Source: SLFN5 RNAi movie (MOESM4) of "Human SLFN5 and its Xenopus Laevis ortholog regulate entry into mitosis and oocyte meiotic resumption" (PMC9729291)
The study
The authors ask whether SLFN5, a member of the Schlafen family, has a role in the cell cycle and proliferation of human cells. They deplete it by siRNA, look for its binding partners, and test its counterpart in Xenopus oocytes.

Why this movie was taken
To follow individual SLFN5-depleted cells live through the cell cycle. The cells are human U2OS cells stably expressing EGFP-PCNA and treated with siRNA against SLFN5; a separate movie shows the control. PCNA is a replication protein, and the authors take PCNA foci in the nucleus as the sign of S phase. The panels are unlabelled: the left looks like a transmitted-light (DIC-type) view and the right is presumably EGFP-PCNA fluorescence of the same field. 40x oil objective, widefield DeltaVision microscope. The methods state one frame every 7 min for 18-24 h; there is no printed clock or scale bar.

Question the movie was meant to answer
How do cells treated with SLFN5 siRNA progress through the cell cycle during filming, and do they divide?

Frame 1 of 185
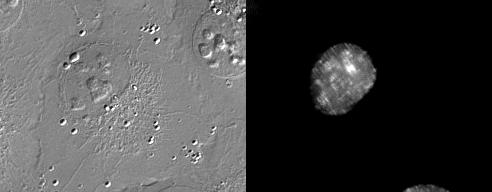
These are human U2OS osteosarcoma cells treated with siRNA against SLFN5. They carry EGFP-PCNA, a tagged version of the ring-shaped clamp that holds DNA polymerases on their template. In a normal cycle, PCNA is spread fairly evenly through the G1 nucleus and gathers into foci at replication sites in S phase. The foci are typically many and fine early on, then fewer and larger as late-replicating heterochromatin is copied. PCNA becomes diffuse again in G2 and spreads through the cell when the nuclear envelope breaks down in mitosis. The experiment asks whether SLFN5-depleted cells pass through these stages and divide.

The central cell is in interphase: it is flat and well spread, with an intact nuclear outline, prominent nucleoli, and a granular zone of organelles beside the nucleus. The small refractile bodies in its cytoplasm are probably lipid droplets or vesicles. EGFP-PCNA is confined to the nucleus but uneven, with one intense patch and several weaker clusters over a diffuse pool. This suggests S phase, perhaps mid to late, but one blurry widefield frame cannot settle it; how the pattern changes will. A second expressing nucleus is cut off at the field edge, while a neighbouring cell with clear nucleoli shows no detectable EGFP-PCNA, so only its morphology can be followed.

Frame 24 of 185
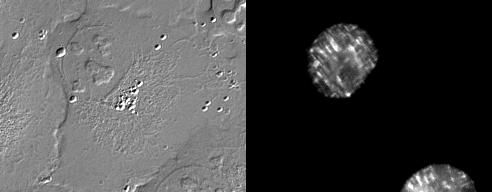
The central cell is replicating its DNA, and over these roughly 2.7 h (at 7 min per frame) its replication sites become much more distinct. EGFP-PCNA stayed mostly diffuse, with one persistent patch, until about frame 13. It then gathered into many bright foci through the nucleus and along its rim, while the large nucleolus came to stand out as a PCNA-poor area. Clamps are probably being loaded at clustered forks as the cell moves into mid S phase, where peripheral heterochromatin typically starts to be copied. The first frame was therefore probably earlier in S phase than I suggested. The foci share one slanted streak direction, an imaging effect, so their size cannot stage the cell, and better focus may add some contrast.

The second expressing cell, now further into view, also has foci. In the central cell, refractile bodies cluster beside the nucleus, probably by dynein-driven transport toward the centrosome. Nucleoli and nuclear outline remain intact, so it is still in interphase.

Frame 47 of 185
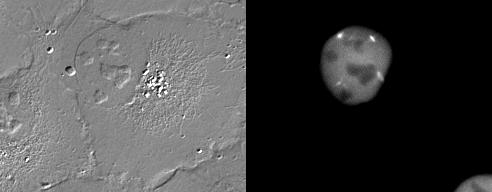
The central cell is finishing DNA replication, so SLFN5 siRNA has not blocked its passage through late S phase. Until about frame 33 its EGFP-PCNA foci stay numerous, at roughly 30–40, while the brightest stand out more and more, probably as replication concentrates in larger late domains. They then drop out within about 50 min: about ten remain by frame 40, and only three distinct foci near the nuclear rim plus a faint interior one at frame 47. These probably mark the last-replicating heterochromatin. As forks finish elsewhere, clamps are unloaded, in other human cells mainly by the ATAD5 complex, and join the diffuse pool. That pool now looks even, and the nucleoli show as PCNA-poor areas. This order supports the earlier mid-S staging.

The second expressing cell seems slightly ahead: its visible part has a few large foci at frames 32–35 and none from frame 40, consistent with G2, though most of its nucleus is out of view. The central cell stays spread, with nucleoli and nuclear outline intact, so mitosis has not begun.

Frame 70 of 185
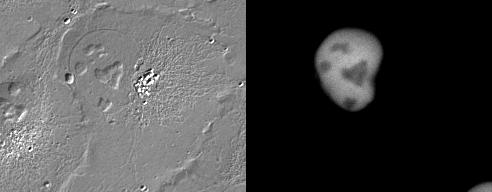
The central cell has completed detectable DNA replication and entered G2 without SLFN5 siRNA stopping it in S phase, though one cell cannot rule out a delay. Its last EGFP-PCNA foci are faint at frame 51 and gone by frame 55, as expected when the final forks terminate and their clamps are unloaded. EGFP-PCNA then stays diffuse to frame 70, about 1.75 h. G1 would look the same, but this state directly follows late S phase with no division between. The brighter nucleus need not mean more PCNA, since display scaling could contribute.

The nucleus becomes indented on the side facing the perinuclear organelle cluster, most clearly from frame 62. Microtubule-based forces or crowding near the centrosome may press on the envelope there, but this is a guess. Nucleoli persist, EGFP-PCNA remains nuclear and the cell stays flat, so it has not entered overt mitosis. The second expressing cell also lacks foci in its visible part, still consistent with G2.

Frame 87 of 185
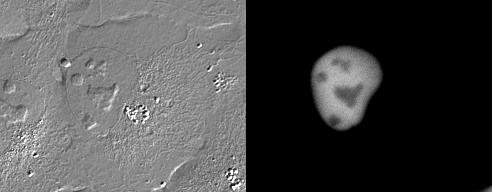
The central cell stays in a G2-like state through these 2 h, with no sign of starting mitosis. EGFP-PCNA remains diffuse and nuclear, no replication foci return, and the same nucleoli persist, whereas they would normally break up as CDK1 activity rises toward mitosis. About 3.7 h have passed since the last foci disappeared. That is within a plausible G2 length for U2OS cells, so it does not yet show a delay.

The nucleus turns modestly, its nucleoli shifting together, and the organelle cluster moves around it in the same direction. The indentation flattens around frames 76–79, then deepens from frame 81 beside the cluster's new position. This supports, without proving, a link between indentation and cluster. Dynein pulling on the envelope can rotate nuclei in other cultured cells and may contribute here.

The second expressing nucleus has almost left the field and can no longer be staged.

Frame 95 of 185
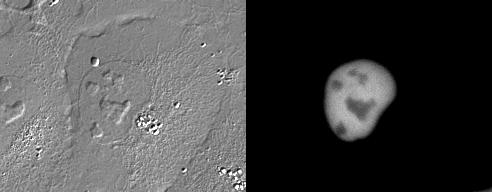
The central cell is still in a G2-like state after nearly another hour, now about 4.7 h after its last replication foci disappeared. EGFP-PCNA stays diffuse and nuclear, so there is no sign of renewed replication or of nuclear envelope breakdown. The same four main nucleoli keep their arrangement and the cell remains flat, so it shows no overt mitotic entry. G2 in U2OS cells commonly lasts several hours and varies between cells, so a delay caused by SLFN5 depletion would have to be judged against the control movie.

The nucleus and organelle cluster shift together by a similar distance, away from the neighbour whose nucleoli move little, opening a wider strip of cytoplasm between the nucleus and that cell border. This suggests they are mechanically coupled, probably through microtubules and the centrosome. The indentation becomes shallower by frames 94–95 although the cluster stays beside it, so the cluster's proximity alone does not set its depth.

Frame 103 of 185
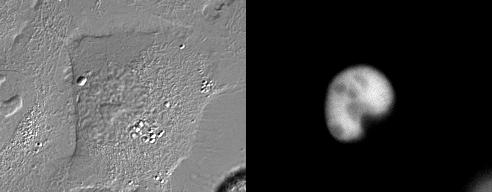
The central cell is probably leaving G2 and entering prophase, about 5.6 h after its last replication foci disappeared. It looks unchanged until frame 100. Within the next 14–21 min its margins straighten and draw inward, and its surface turns coarse as the flat nuclear outline is lost, probably as adhesions loosen and rounding begins. By frame 103 the PCNA-poor nucleolar areas are fainter and altered, as expected when rising CDK1 activity shuts down ribosomal RNA synthesis. Thickening and defocus may add to this, but the neighbour's nucleolus stays sharp.

EGFP-PCNA remains nuclear, so the envelope is still a barrier, yet a deep cleft opens beside the organelle cluster in one 7-min step. In other cells, dynein at prophase centrosomes pulls such invaginations before envelope breakdown; that may be happening here.

A rounded cell with diffuse EGFP-PCNA appears at the field edge from frame 98. It is probably the second expressing cell, now in mitosis, consistent with its earlier lead.

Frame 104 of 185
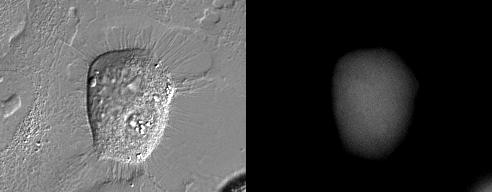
The central cell has entered mitosis: its nuclear envelope broke down within this single 7-min step, confirming the earlier prophase reading. EGFP-PCNA, confined to a cleft nucleus one frame ago, now fills the whole cell evenly, with no nucleolar gaps. Its dimmer signal fits the nuclear pool being diluted into the cytoplasm rather than destroyed. CDK1-driven disassembly of nuclear pores and lamina probably removed the barrier, perhaps helped by the tearing forces suggested by the cleft.

The cell rounds up at the same time, drawing its margins inward and thickening. Retraction fibres radiate from it across its former footprint, probably anchored at remaining adhesions; in other cells they help orient the spindle. RhoA-driven cortical contraction and osmotic swelling typically power rounding. Chromosomes cannot be identified with confidence.

Mitotic entry comes about 5.7 h after the last foci vanished, so SLFN5 siRNA did not block G2 exit here. Division remains to be seen.

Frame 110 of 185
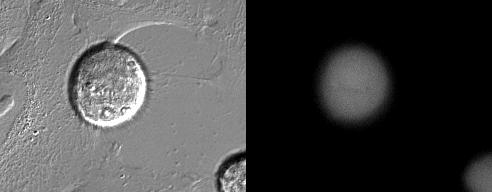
The central cell has completed mitotic rounding and is probably in prometaphase to metaphase, about 42 min after envelope breakdown was first seen. It rounds mostly within the first 14 min, then slowly becomes a near-sphere as its tapered corner pulls in and most long retraction fibres disappear. Cortical tension and hydrostatic pressure probably hold this shape, giving the spindle room to form.

EGFP-PCNA still fills the whole cell, but a faint dimmer band crosses its middle at frames 108 and 110, with a matching band of texture in transmitted light. This is probably condensed chromosomes aligning at a metaphase plate and excluding soluble PCNA. The large vesicles now lie mainly near the cortex, as expected if a spindle fills the centre, though the spindle itself is not visible.

No chromosome separation or furrow appears; this duration is still plausible for U2OS mitosis. The edge cell has stayed rounded for at least 84 min, possibly a mitotic delay, but too little of it is visible to judge.

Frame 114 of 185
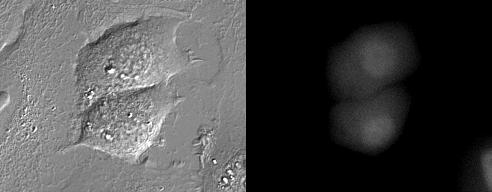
The central cell has divided: SLFN5 siRNA did not prevent this cell from replicating its DNA, separating its chromosomes and completing furrow ingression. About 49 min after envelope breakdown was first seen, it elongates and indents first on one side (frame 111), probably in anaphase. The furrow forms in the plane of the dim band, supporting its reading as a metaphase plate. One frame later only a narrow neck joins the daughters, as expected from RhoA-driven actomyosin constriction. Final abscission cannot be resolved.

Both daughters then flatten over the old footprint, one about 7 min ahead. By frame 114 each has one region enriched in EGFP-PCNA, so nuclear envelopes have probably resealed and import has resumed. Cytoplasmic signal remains, so import is incomplete; thinning cells would also look dimmer. No foci are visible, consistent with early G1.

The edge cell also flattens from frame 112 and regains nuclear EGFP-PCNA, so it was not permanently arrested, though its division is out of view.

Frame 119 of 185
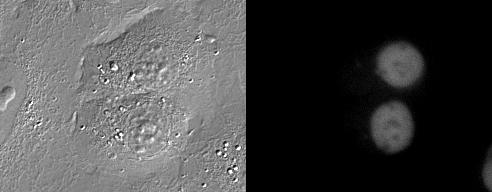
Both daughters have rebuilt working interphase nuclei within about 35 min and look like early G1 cells. EGFP-PCNA moves into the nuclei fastest over the first 14 min. The cytoplasm is then almost cleared by frame 119, which supports the earlier reading of resealed envelopes and resumed import. A tagged PCNA trimer is too large to diffuse freely through pores, so importin-driven transport probably concentrates it.

The nuclei also enlarge and round out, probably through chromatin decondensation, import and membrane addition, with cell flattening contributing. PCNA-poor areas appear from about frame 116 and sharpen by frame 119, matching bodies in transmitted light. These are probably nucleoli reforming as CDK1 inactivation lets ribosomal RNA synthesis restart.

The daughters spread and their vesicles disperse, while their shared border persists. Their nuclei are similar in size and PCNA signal, with no obvious micronuclei, so division shows no gross asymmetry, although small segregation errors would be missed. Neither has replication foci.

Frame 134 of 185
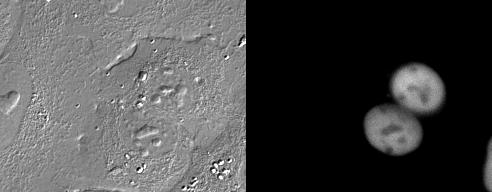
Both daughters continue through early G1, about 2.6 h after the furrow closed. EGFP-PCNA stays nuclear and diffuse with no replication foci, as expected before S phase. In both nuclei the faint, scattered PCNA-poor areas become fewer and sharper, matching smooth bodies in transmitted light; small nucleoli are probably growing and fusing as ribosome production resumes.

The nuclei enlarge, probably through import, chromatin decondensation and spreading. The lower one is briefly pear-shaped at frame 127 and regains a round outline within 14–28 min, suggesting transient cytoskeletal force on a pliable envelope. Signal rises in both, more in the upper nucleus, but display scaling, thickness or focus could explain this.

The two nuclei also close their gap by frame 127, then stay pressed together or overlapping. Their shared border is now hard to follow. Daughter cells often draw together or overlap after mitosis, but furrow regression into one binucleate cell cannot be excluded, so my earlier "has divided" is secure only for furrow ingression.

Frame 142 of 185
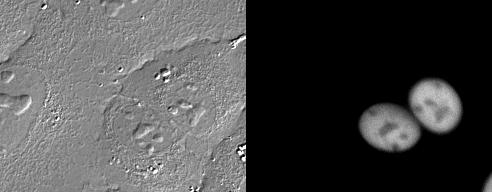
Both daughters are still in G1, about 3.5 h after the furrow closed. EGFP-PCNA stays diffuse and nuclear with no replication foci, and the main nucleoli keep their arrangement in each nucleus, so nucleolar reformation has largely settled.

The main change is mechanical. The two nuclei slide past each other, turning the line between them by roughly 30°, mostly within about 21 min (frames 135–138). The upper nucleus turns by nearly 20° in the same direction over those frames, its nucleoli with it, so it partly pivots around its sister. The lower nucleus then turns by roughly 20° the opposite way by frame 142. They therefore rotate as well as shift, and independently of each other, as expected if each is moved by its own centrosome and cortex through microtubules and actomyosin. They also separate slightly and by frame 142 only touch.

A curved margin becomes clearer around the lower daughter from frame 139, and by frame 142 it runs in between the nuclei from a notch in the pair's outline. This favours two separate, partly overlapping cells over furrow regression, though abscission itself remains unresolved.

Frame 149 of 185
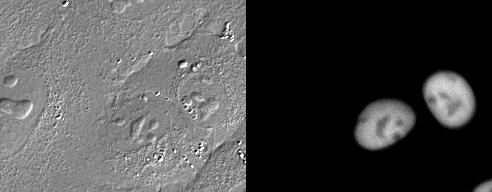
Both daughters are still in G1, about 4.3 h after the furrow closed. EGFP-PCNA remains diffuse and nuclear in each, without replication foci. A G1 of several hours is normal for U2OS cells, so this does not suggest that SLFN5 depletion blocks S-phase entry.

The daughters' nuclei are moving apart: they lose contact by about frame 144, and the gap widens steadily to frame 149, mostly because the upper nucleus travels away. The lower nucleus also turns by roughly 30–40°, mainly after frame 145. Its nucleoli turn with it, so this is true rotation, continuing in the direction it took as the nuclei slid past each other, whereas the upper nucleus turns little. Probably each daughter is spreading and polarising separately, with dynein, microtubules and actomyosin repositioning its nucleus.

Independent nuclear movement further favours two separate cells over furrow regression, but nuclei sharing one cytoplasm can also separate, and abscission is still unresolved. The nuclei keep the same main nucleoli, so their internal organisation looks stable.

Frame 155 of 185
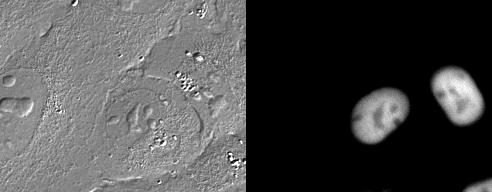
Both daughters remain in G1, about 5 h after the furrow closed: EGFP-PCNA stays diffuse, no replication foci appear, and the nucleoli keep their arrangement. This is still a plausible G1 length for U2OS cells.

Each daughter is organising its own cell centre. Loose refractile vesicles gather into one compact cluster beside each nucleus, probably by dynein-driven transport toward that daughter's centrosome. Meanwhile the lower nucleus keeps turning the same way as before, by nearly 20° with its nucleoli, while the upper one hardly turns. Both nuclei flatten on the side near their cluster, gradually from about frame 151. This echoes the mother's G2 indentation and suggests local pressure or microtubule-based force on the envelope, though spreading forces could also contribute. The nuclei drift slightly further apart.

A curved ridge between the nuclei sharpens from frame 151, and by frame 155 a nearly complete outline surrounds the lower nucleus and its vesicles. It is probably that daughter's margin, though a ridge around its thicker cell body is possible. With the separate clusters, it makes furrow regression less likely, but abscission is still not directly seen.

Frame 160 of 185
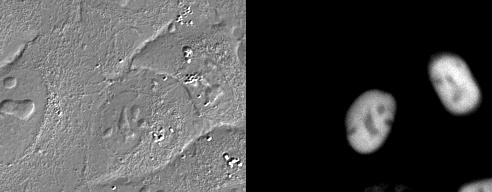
Both daughters remain in G1, about 5.6 h after the furrow closed. EGFP-PCNA stays diffuse around the same PCNA-poor nucleoli and no replication foci form, which still gives no evidence of a G1 block.

The lower daughter repositions its nucleus, which turns by roughly 20° and shifts away from its sister over these 35 min. Its nucleoli turn with it, so this is rotation rather than only a change of shape, though the nucleus also looks narrower. Its vesicle cluster moves much less and the flattened side still faces it, so dynein and microtubules anchored at the cell centre may be turning the nucleus. The upper nucleus drifts the other way with little rotation.

The upper daughter's border sharpens to a pointed tip where it meets the lower one, further favouring two cells. The lower daughter's outline fades on its outer side, so that part was probably a ridge around the thicker cell body rather than its margin, as I suggested earlier.

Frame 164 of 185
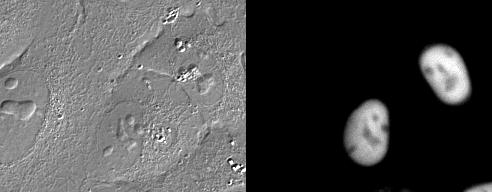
Both daughters remain in G1, about 6.1 h after the furrow closed. EGFP-PCNA is still diffuse, with no replication foci, so neither has visibly begun S phase, and this is still within a plausible G1 length for U2OS cells.

The lower daughter keeps repositioning its nucleus around its cell centre. Over these 28 min the nucleus turns steadily by roughly 15°, its nucleoli turning with it, and slides further from its sister, while its vesicle cluster hardly moves and still faces the flattened side. This supports microtubule forces anchored at the centrosome, though actomyosin flow could also move the nucleus. The upper nucleus shifts almost without rotating, and its compact vesicle cluster now lies right against it, suggesting a tighter nucleus–centrosome arrangement.

The ridge between the daughters persists, still favouring two cells. The lower daughter's raised border with the edge cell becomes lower and broken by frame 164, probably as margins flatten or overlap, though focus may contribute.

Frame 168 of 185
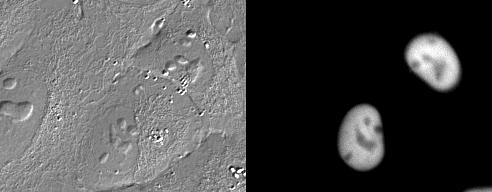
Both daughters remain in G1, about 6.5 h after the furrow closed. EGFP-PCNA stays diffuse around the nucleoli and no replication foci form, so there is still no visible S-phase entry and no clear evidence of a delay.

The upper daughter is now the one repositioning its nucleus. The nucleus moves away from its sister, gradually at first and then faster in the last 7 min, when most of a roughly 15–20° turn occurs. Its nucleoli turn with it, so this is true rotation. Its vesicle cluster, pressed against the nucleus before, loosens from frame 166 and partly spreads along the border with the sister, and what remains comes to lie on the sister-facing side. The flattened side turns the same way and still faces it, so microtubule forces from the cell centre may be turning the nucleus, though actomyosin flow could move both. The tight nucleus–cluster arrangement I noted was therefore transient.

The lower nucleus drifts slightly further outward. The ridge between the daughters becomes less continuous, probably as margins flatten or overlap, though focus may contribute.

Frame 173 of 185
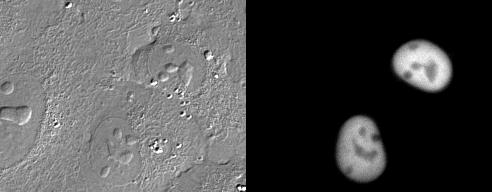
Both daughters remain in G1, about 7.1 h after the furrow closed: EGFP-PCNA stays diffuse with no replication foci, and each nucleus keeps its main nucleoli. This is still within a plausible G1 length for U2OS cells.

The upper daughter goes on turning its nucleus, by roughly 20°, most of it in the first 14 min. Its nucleoli rotate together, and its flattened side swings further toward the sister. The nucleus also stops moving away and shifts sideways toward its own raised margin. Its vesicle cluster thins and scatters into single vesicles by frames 172–173, after most of the turn, yet the flattening persists. Pressure from packed vesicles is therefore not needed to maintain it; microtubule or cortical forces are likelier.

The lower daughter moves its nucleus and compact vesicle cluster together, away from the sister, consistent with nucleus–centrosome coupling, while the nucleus broadens. The ridge between the daughters is now hard to trace, probably because their margins have flattened or overlap.

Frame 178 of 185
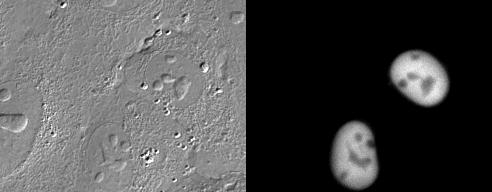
Both daughters remain in G1, about 7.7 h after the furrow closed. EGFP-PCNA is still diffuse around the same main nucleoli, without replication foci, so S phase has not visibly begun. G1 length varies widely between U2OS cells, so this does not by itself show a delay.

The upper daughter now reverses its nucleus: it turns back by roughly 10–15°, mostly in the last 21 min, undoing about half to two-thirds of the previous interval's turn. Its nucleoli turn together. A back-and-forth swing fits competing cytoskeletal pulls better than a steady one-way torque, though this is a guess. The flattened side persists with only scattered vesicles beside it, again arguing against pressure from a packed cluster. The lower nucleus hardly turns. The distance between the sister nuclei barely changes, and much of their displacement is shared with the neighbour's nucleoli, suggesting field drift more than migration.

The upper daughter's raised margin becomes a longer, lower border lined with vesicles, probably as it spreads against the adjoining cell. The lower daughter keeps its vesicle cluster facing its nucleus's flattened side, although the cluster loosens slightly.

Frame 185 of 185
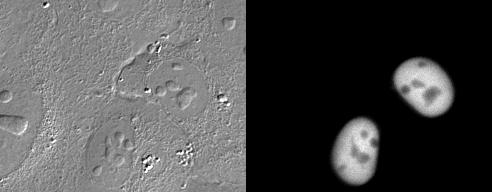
Both daughters end the movie in a G1-like state, about 8.5 h after the furrow closed: EGFP-PCNA stays diffuse around the same nucleoli, with no replication foci. This SLFN5 siRNA-treated cell therefore finished S phase, divided and rebuilt two nuclei. Whether the daughters' G1 is delayed stays open: the control movie follows its own daughters for less than 2 h after furrowing, so it offers no G1 length to compare.

The upper daughter's pointed margin and sister-facing edge re-emerge from frame 183, enclosing a wedge of cytoplasm. This again favours two cells, although abscission was never directly seen. The nuclei move modestly closer, with little shared drift. The lower nucleus turns by roughly 10–15°, mainly after frame 181 and against the direction of its long earlier rotation, while the upper one goes on turning back by slightly less. The nucleoli turn with each nucleus, so both daughters are still adjusting nuclear orientation, probably through microtubule or cortical forces.

Scattered vesicles between the daughters gather into a second compact cluster, probably by dynein-driven transport, though their owner is unclear.

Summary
EGFP-PCNA reports the cycle because the clamp gathers at active forks, disperses when they finish and stays nuclear only while the envelope is closed. Times assume 7 min per frame. The central cell began in probable early-to-mid S phase, formed many replication foci by 2.7 h, and lost most of them between about 3.8 and 4.6 h. Only a few late foci remained at 5.4 h, and the last vanished by 6.3 h. It then spent about 5.7 h in G2 and prophase. A deep nuclear cleft appeared at 11.9 h, and by 12.0 h PCNA had filled the rounding cell, marking envelope breakdown. A probable metaphase plate was visible by 12.6 h. The cell elongated at about 12.8 h, and the furrow had closed to a narrow neck one frame later. Both daughters reimported PCNA, rebuilt nucleoli, spread, and shifted and rotated their nuclei. They stayed in a G1-like state, without foci, until the end at 21.5 h.

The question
This SLFN5 siRNA-treated cell finished S phase, passed through G2 and mitosis, and produced two daughters with similar nuclei. Frames 24–55 show S phase ending, 55–103 G2 and prophase, 104–112 mitosis and furrowing, and 114–185 daughter nuclei in G1. Progression and division therefore remained possible in this cell, although final abscission is only inferred. In the control movie two cells also finish S phase and divide. They take about 4.0 and 5.4 h from the loss of foci to envelope breakdown, against 5.7 h here, and about 42–49 min from breakdown to a furrow, against 56 min. Mean G2 in three human lines including U2OS was 3.4–4.0 h, with wide variation between cells (PMC6423720). This cell's G2 is thus rather long but close to the slower control cell, and one cell cannot show or exclude a modest delay. Its knockdown is not shown, and its S-phase start and the daughters' G1 end were not captured. The control daughters are seen for under 2 h, so G1 cannot be compared.

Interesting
1. The nucleus forms a deep cleft beside the organelle cluster one frame before its envelope breaks down (frames 103–104). Both dividing control nuclei are also notched or folded just before breakdown, so the cleft is probably part of ordinary mitotic entry rather than an effect of SLFN5 loss. Centrosomal dynein may be pulling on the envelope. Confidence is high for the cleft, moderate for the cause. Labelled lamin and centrosomes, with acute dynein inhibition, would test it.

2. The lower daughter's nucleus rotates one way by about 130° in roughly 4 h (frames 138–173), its nucleoli turning with it, while its flattened side comes to face its vesicle cluster. The upper nucleus instead swings: about 35° one way (frames 166–173), then about 20° back. Its flattening outlasts dispersal of its vesicle cluster, so packed vesicles are not required. Rotation is clear; microtubule forces are a guess. Centrosome labelling, with separate nocodazole and myosin inhibition, would help.

3. The edge cell takes at least 105 min from envelope breakdown (by frame 97) to regaining nuclear PCNA (frame 112), against about 70 min for the central cell and about 56 and 77 min for the two control cells. It may have had a mitotic delay, but confidence is low because it is one cell, mostly out of view. Timing many control, depleted and rescued cells with labelled chromatin would test this.

